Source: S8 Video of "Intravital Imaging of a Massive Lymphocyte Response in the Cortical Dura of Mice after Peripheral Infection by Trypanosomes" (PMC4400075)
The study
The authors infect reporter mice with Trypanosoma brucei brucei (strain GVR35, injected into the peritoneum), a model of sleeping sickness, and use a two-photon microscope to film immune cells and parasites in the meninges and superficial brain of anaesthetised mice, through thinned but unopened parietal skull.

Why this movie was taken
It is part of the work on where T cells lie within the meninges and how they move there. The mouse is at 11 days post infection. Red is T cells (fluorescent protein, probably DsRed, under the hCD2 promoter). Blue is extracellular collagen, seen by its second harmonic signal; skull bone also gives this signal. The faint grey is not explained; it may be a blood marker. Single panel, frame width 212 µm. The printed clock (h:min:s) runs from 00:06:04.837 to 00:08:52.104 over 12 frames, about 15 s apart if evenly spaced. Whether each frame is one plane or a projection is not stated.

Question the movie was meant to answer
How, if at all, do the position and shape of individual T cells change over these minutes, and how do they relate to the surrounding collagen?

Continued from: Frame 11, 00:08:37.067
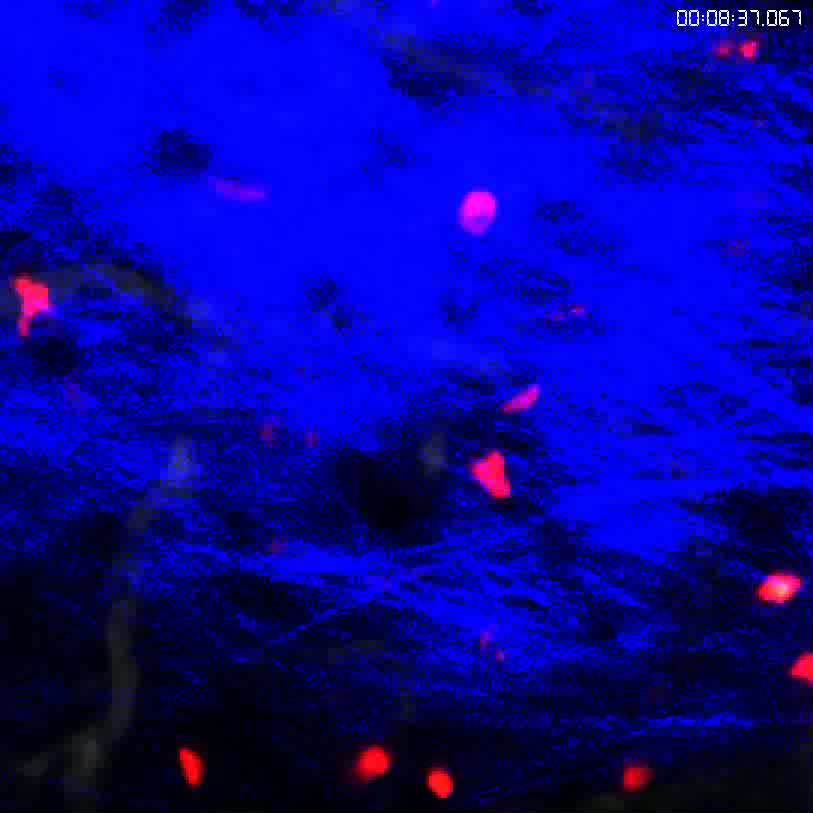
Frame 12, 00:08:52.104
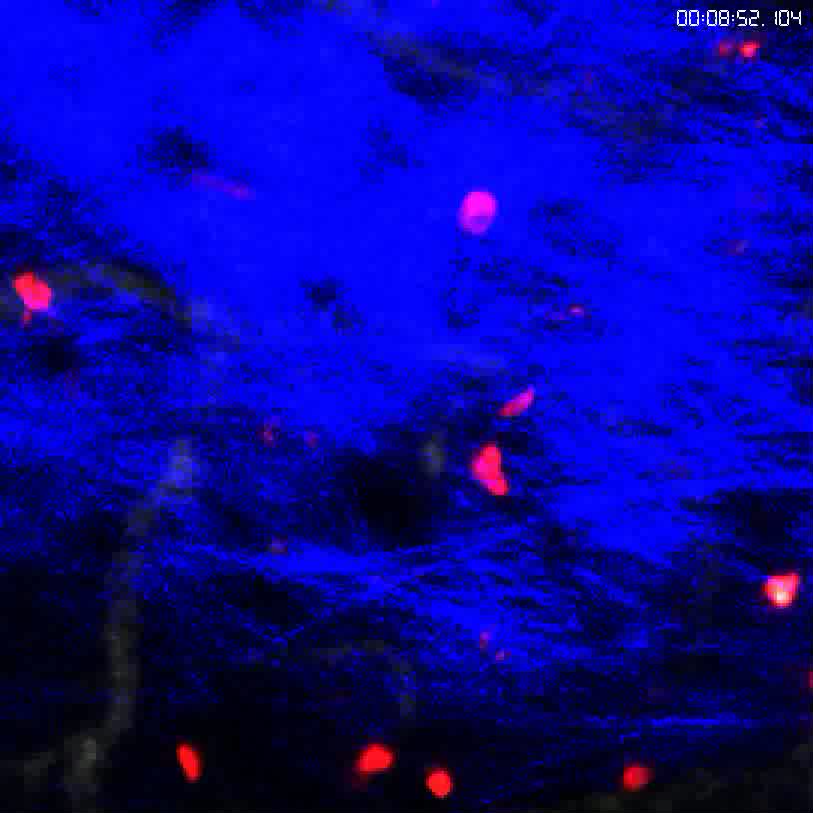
The fast T cell has not stopped: its front gains about 5 µm and its tail 3 to 4 µm, so its centre moves near 15 µm per minute, up from about 10. The previous near-halt was therefore probably a brief hesitation, though the cell is thinner and dimmer again, and movement in depth may hide part of its travel.

A second cell, at the far edge, draws its visible border back by about 5 µm and almost leaves the field, so it probably crawled out. Its brighter neighbour pushes out two corners with little travel, and its pale core brightens, more than the vessels do in this frame.

The bent cell merges its competing front corners into one compact body and retracts its tail by 3 to 4 µm, probably a contraction phase, with nearly all of it now over the probable vessel. The broad-fronted cell lengthens and regains its waist as its front advances about 2 µm, and its oval neighbour, long stalled, creeps about 1.5 µm.

The rounded cell has stayed parked throughout, with no measurable shift. Over these minutes, T cells under similarly bright collagen signal ranged from stationary to fast, so that signal alone does not predict motility. It is saturated over much of the sheet, so guidance by individual fibres remains unresolved.

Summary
T cells in the infected meninges crawl or stay put individually, presumably by actin-driven protrusion and myosin-driven rear contraction, while the collagen and probable vessels stay in place. From 00:06:19, a small cell elongated over the dense collagen, then ran along a curve. It reached about 26 µm in length, kept near 30–35 µm per minute from 00:06:50 until about 00:08:06, then slowed and dimmed, probably partly by leaving focus. It ended about 64 µm from its start.

The bent cell covered about 20 µm through cycles of front spreading, tail forking and retraction, partly out of view from 00:06:34 to 00:07:35. It met the edge of a probable vessel as early as 00:07:05 and lay almost wholly over it by 00:08:52. The broad-fronted cell gained about 12 µm and its oval neighbour about 8 µm, mostly early.

In the row in collagen-poor territory, one cell crept about 9 µm in steps near 1 µm, a second moved about 12 µm, mostly after 00:07:05, and two stayed. The rounded cell over dense collagen never moved. One far-edge cell had almost left view by 00:08:52.

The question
Partly answered. Position and shape clearly vary between individual T cells. The fast runner is clearest from 00:06:34 to 00:08:06, slow crawling shows in the bent cell throughout, and the rounded cell is unchanged in every frame. Elongation accompanied the fastest travel, but compact cells also moved and some cells reshaped with little displacement. In the study's uninfected movie the one travelling T cell averages only about 5 µm per minute, but two single movies cannot show an effect of infection.

The collagen relationship is less clear. T cells occupied dense and sparse regions, and both held moving and stationary cells, so local collagen signal alone did not predict motility in this small sample. Much of the dense signal is saturated, so fibres along the runner's path could not be seen. Second harmonic signal also probably reveals only a skeleton of the matrix (PMC5063845). Contact, guidance by fibres and meningeal layer remain unresolved without depth, and bone contributes to the same signal.

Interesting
1. The runner's rear retraces its front's curve, at up to about 35 µm per minute, where T cells in lymph nodes average somewhat above 10 (PMC4865483). No faint grey tube follows its path, although other tubes are visible, so a marker-filled vessel is unlikely. Dural T cells in this infection appear to move in spaces unrelated to blood vessels (PMC5595162). A gap between collagen sheets, an unmarked channel or free steering would look the same. Confidence is low. Fast z-stacks with unsaturated collagen would test it, as would asking whether later cells reuse the path.

2. A small dim cell near the bent cell moved roughly parallel to it, about 14 µm by 00:08:06, at a similar 7 µm per minute, fading steadily as it went. They may share a track or a chemical cue. The movement is fairly certain; coordination is a guess from two cells. Tracking many pairs against randomised headings, with chemokine receptor blockade, would test it.

3. A far-edge cell has a pale, nearly white core. Its grey signal fell by 00:06:50, then rose to its highest in the last frame, when the vessels also brightened slightly. Most of the time it was at least twice that of the comparison T cells, so it may carry the marker, perhaps by uptake. Since T-cell signal is saturated, bleed-through from a very bright cell is not excluded. Confidence is low. Separate channels, spectral unmixing and staining for T-cell and macrophage markers would decide.

